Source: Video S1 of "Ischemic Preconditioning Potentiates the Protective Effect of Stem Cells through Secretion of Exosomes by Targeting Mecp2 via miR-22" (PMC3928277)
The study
The authors culture mesenchymal stem cells (MSCs) from mouse bone marrow (C57 black 6), collect the exosomes they secrete with or without ischemic preconditioning, and test what these exosomes and the microRNA miR-22 do in heart muscle cells and infarcted mouse hearts.

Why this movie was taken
It is the live-imaging part of the work, following labelled miR-22 and an exosome marker in cultured MSCs. The cells were transduced with lentivirus for CD63-RFP (red; CD63 is an exosomal membrane protein), then transfected with a miR-22 mimic carrying fluorescein (green), and washed, including with medium containing RNase. No preconditioning is mentioned for these cells. Single merged view: green, red and transmitted light (grey); overlapping green and red look yellow. Confocal, 20× or 40× objective, 37°C, 5% CO2. Images were taken every 30 s; whether the 6 frames are consecutive is not stated. No clock or scale bar in the frames shown.

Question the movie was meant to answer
Where are the miR-22 and CD63 signals in and around living MSCs, and does their position change over time?

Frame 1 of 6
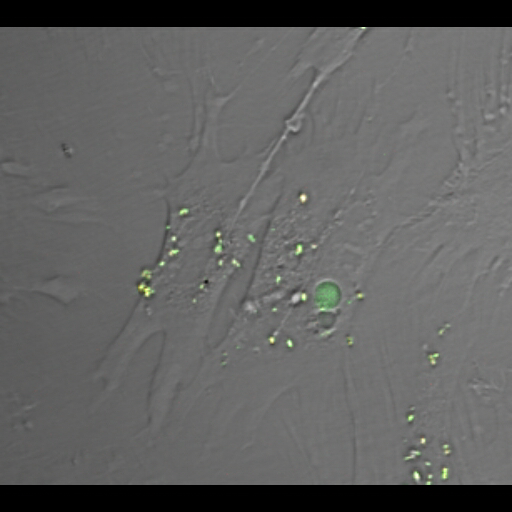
These mesenchymal stem cells are spread, fibroblast-like cells whose endosomal system both takes in material and exports vesicles. CD63 sits in the membranes of late endosomes, multivesicular bodies and lysosomes; when a multivesicular body fuses with the plasma membrane, its internal vesicles leave as exosomes, which can carry microRNAs. The movie asks whether miR-22 shares compartments with CD63, and whether those compartments move or reach the cell edge.

At the start, miR-22 is concentrated in discrete puncta rather than spread through the cytosol. Most puncta, about four in five, also carry CD63, the rest are mainly miR-22, and almost no CD63 shows without miR-22. Most lie in the granular, organelle-rich cytoplasm of the central cells and of a cell near the lower right; the thin outer lamellae are nearly empty. This fits late endosomes or multivesicular bodies, but overlap alone does not show sorting into exosomes: in HeLa cells about half of internalised siRNA-lipid particles end up in CD63-positive late endosomes simply by uptake (PMC12217163), and complexes stuck to the cell surface could also look like puncta. HeLa cells hold roughly 200 CD63-rich compartments each (PMC5839777), so the few shown per cell here are probably only the brightest. Single exosomes are too small to resolve.

One dense group with strong CD63 lies at a cell's left margin; whether it is inside, attached or already released cannot be told yet. A large sphere filled with diffuse fluorescein signal and no detectable CD63 is far too big for an exosome, and is possibly a bleb, vacuole or dying-cell fragment.

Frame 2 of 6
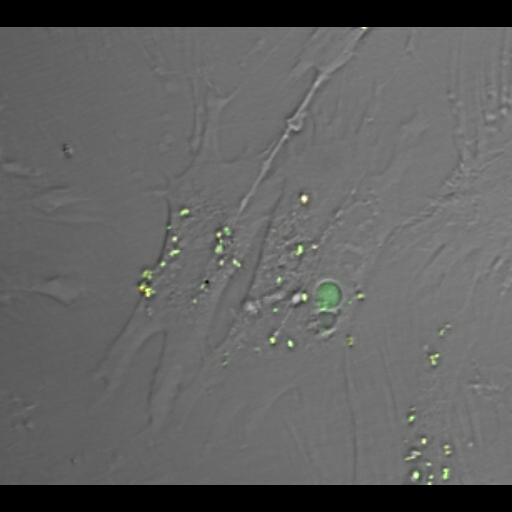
The miR-22 compartments are held in place, but one miR-22-bearing object has moved. In the left central cell, a two-lobed, mainly miR-22 punctum that lay alone near the dark furrow is gone, and a similar two-lobed one now sits beside the upper end of the nearby short row of mixed miR-22/CD63 puncta. The likeliest reading is a single sideways move of about four punctum widths while its neighbours barely shifted, so the cell itself did not move. Motors could do this: kinesin and dynein carry endosomes along microtubules in stop-and-go runs (PMC9845747). A particle lying on top of the cell and drifting in the medium would look the same in one projected plane, so the movement does not yet prove intracellular transport. With a gap between frames, one spot leaving focus as another enters cannot be excluded.

The arriving punctum remains distinct from its neighbours, so it may be docking or just passing; fusion or transfer of miR-22 into a CD63 compartment is not shown. The CD63-rich group at the left margin keeps its arrangement, which suggests it is anchored in or on the cell, and no release is visible. The large fluorescein-filled sphere is also essentially unchanged.

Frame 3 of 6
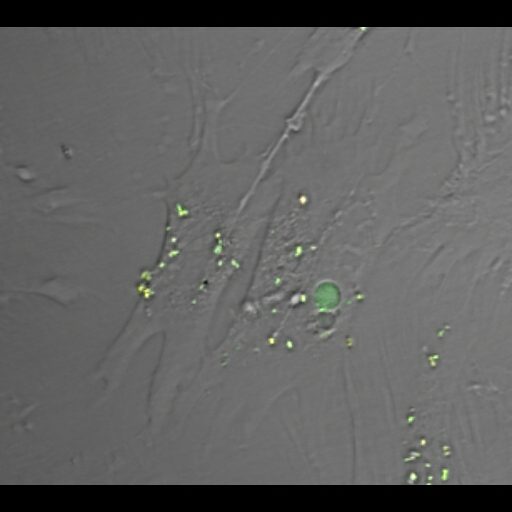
The mobile miR-22 object has probably kept travelling in the same general direction across the left central cell, covering about eight punctum widths, twice its previous step. The punctum at the upper end of the short miR-22/CD63 row is gone, while the pair near the cell's upper left margin has gained a mainly miR-22 arm on its edge-facing side, making a three-lobed cluster. The added area matches the missing punctum. If these are the same object, it passed its neighbours without staying docked, which weakens the docking idea. A motor-driven run toward the periphery would give this path, but so would a particle drifting in the medium just above the cell, whose overlap with the row and then the pair would be only in projection. Loss of focus, plus rearrangement within the pair, remains possible.

Some CD63 signal lies where the lobes meet, but they remain distinguishable, so this is apparent clustering at most, without evidence of fusion or content mixing. The cluster is still within the cell's outline, and no release is visible. Most other puncta, including the CD63-rich group at the left edge, hold their arrangement, so long-range movement is confined to this one object. Away from the labelled cells, a flat structure at a neighbouring cell's edge has become a brighter, compact bulge, possibly ruffling or blebbing, though a focus change is also possible.

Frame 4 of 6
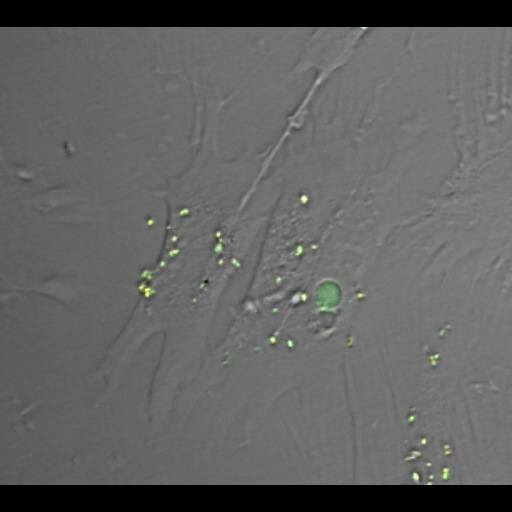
The mobile miR-22 object is now probably outside the left central cell, which would fit export only if it was inside before. The three-lobed cluster has lost its edge-facing arm and is a pair again, while a compact punctum carrying both miR-22 and CD63 lies beyond the cell's dark left margin, where there was none before. The simplest link is that the arm continued outward, about five punctum widths, which would make the clustering a brief stop or a mere overlap rather than fusion.

The crossing itself was not captured, and the arm looked mainly miR-22 whereas the outer punctum shows clearer CD63, although CD63 signal was present at the arm's base, so their identity is probable but not proved. The margin did not seem to slow it: this step falls within the range of the two made over the cell. That is easier to explain for a particle gliding above the cell all along than for a compartment that must reach and fuse with the plasma membrane. The punctum is too large for one exosome; it could be a clump of exosomes, a larger shed vesicle, a leftover transfection complex or labelled debris, or still sit inside a lamella too thin to see. The other puncta, including the CD63-rich marginal group, largely hold their places, arguing against general cell movement.

On the thin process above the central cells, a swelling has been creeping steadily away from them since the start, now about two-thirds of a punctum width, while the process beside the cells stays fixed.

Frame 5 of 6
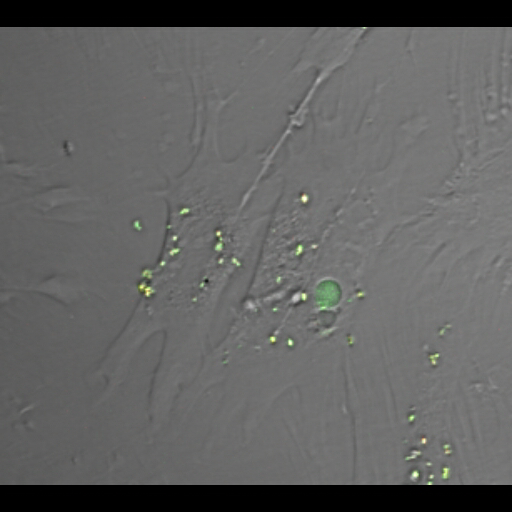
The miR-22 punctum outside the left central cell is still moving away from it, but more slowly. It now lies about two punctum widths farther from the dark margin, its smallest step so far, while the pair inside the margin and the CD63-rich group hold their places. This continued separation argues against a particle stuck to the cell edge and is compatible with export, but does not support it over other routes. A particle free in the medium could drift this far by diffusion or flow, and motors could also carry a compartment through a very thin lamella of this cell or a flat neighbour.

The punctum is again two-lobed and mainly miR-22, with little CD63, closely resembling the punctum that lay over the cell in the first two frames. This supports one object throughout and suggests that it turns as it travels, appearing compact when seen end-on. A freely tumbling particle would do that easily; a compartment held on a microtubule could also rotate, but none of the stationary puncta does so obviously. CD63 has dropped on this object while miR-22 signal is nearly unchanged, and no displaced CD63 spot appears beside it, so a shift between channels is a poor explanation. A CD63-bearing part turned out of focus remains possible, as does a different particle in the previous frame. CD63-positive exosome release therefore remains unproven.

The bulge at the neighbouring cell's edge is flat again, so that change was brief.

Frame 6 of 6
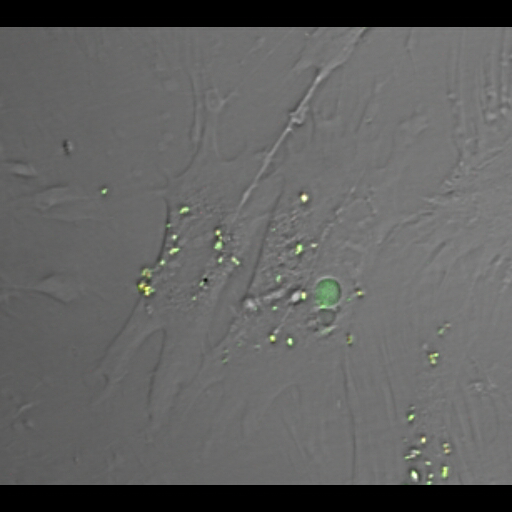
The miR-22 punctum outside the left central cell has moved much farther this time, about seven of its own widths, and now lies near the thin processes of a neighbouring cell. Its path still leads away from the cell but has turned, and this step is more than three times the last one. The persistent outward bias makes pure diffusion unlikely, while the unequal steps argue against steady flow. Irregular drift in the medium plus diffusion fits best; stop-and-go motor transport would need an unseen lamella, perhaps the neighbour's. Uptake by the neighbour is not shown.

The punctum is compact again, smaller and dimmer, and mainly miR-22 with weak CD63. It has probably turned once more or is leaving the focal plane, as a free particle would. The other puncta, including the CD63-rich marginal group, hold their places. The swelling on the long process above the central cells has now crept just over one punctum width away from them at a nearly constant pace, so it is a slow movement along that process rather than a focus change.

Overall, most compartments in these cells carry both miR-22 and CD63 and stay nearly fixed, while one mainly miR-22 object probably travels outward. Because it moves and turns in the same way over the cell and beyond it, a loose particle is at least as likely as an exported compartment, and release of miR-22 in CD63-positive exosomes is not demonstrated.

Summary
These mesenchymal stem cells hold miR-22 in discrete compartments, most also carrying CD63, consistent with late endosomes or multivesicular bodies. In other work, such bodies move along microtubules (PMC9845747) and fuse with the plasma membrane to release exosomes, including in mesenchymal stem cells (PMC5839777). If the frames are consecutive, they span 0 to 2.5 min. Throughout, nearly all compartments stay fixed to well within one punctum width, so the cells and their endosomes look stable. The exception is one mainly miR-22 punctum first seen over the left central cell. It probably shifts toward that cell's left margin by 0.5 min, overlaps a marginal pair at 1 min, appears beyond the margin at 1.5 min and lies near a neighbour's processes by 2.5 min. Its steps range from about two to eight punctum widths, all with an outward component. That bias makes pure diffusion unlikely, but the pace is not steady. It looks two-lobed in some frames and compact in others, and behaves alike on both sides of the margin. A loose particle turning and drifting above the cell all along, never inside it, is therefore at least as likely as export.

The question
The movie answers it partly. Frame 1 shows miR-22 in puncta, about four in five of them with CD63, within the cells and in one group at the left margin; frames 2 to 6 show that nearly all keep their positions. One punctum probably changes place in frames 2 and 3, and a miR-22 punctum is outside the visible margin in frames 4 to 6, moving away. CD63 is strong on it only in frame 4 and weak in frame 6. Position change is therefore shown, but the identity of this object across frames is inferred. Overlap does not prove loading into exosomes: in HeLa cells about half of internalised siRNA-lipid particles reach CD63-positive late endosomes by uptake (PMC12217163). Neither release nor uptake was captured.

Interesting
First, CD63 is almost never seen without miR-22, and only a few CD63 puncta show per cell, against roughly 200 CD63-rich compartments in a HeLa cell (PMC5839777). The display may show only the brightest, or the puncta may be complexes or broadly autofluorescent material; this is a guess. The CD63-rich group at the left margin stays put throughout, but its location inside or on the cell is unknown. Single-label and dye-only controls, a membrane dye with z-stacks, and a pH-sensitive CD63 reporter would separate these and reveal fusion.

Second, a large sphere keeps diffuse fluorescein signal and no detectable CD63, beside a dimmer rounded body. It might be a vacuole, bleb or engulfed dead-cell fragment, or hold free dye rather than intact miR-22. Its persistence is clear, its nature a guess. Lysosome and annexin V staining, and a dye-only control, would test this.

Third, the swelling on the long thin process above the central cells creeps away from them in every interval, at a nearly constant pace totalling just over one punctum width, while the process beside the cells stays fixed. It could be cargo or membrane moving along a process or intercellular bridge. I am confident of the movement, unsure of its cause. Faster membrane and mitochondrial imaging, with nocodazole, would test it.

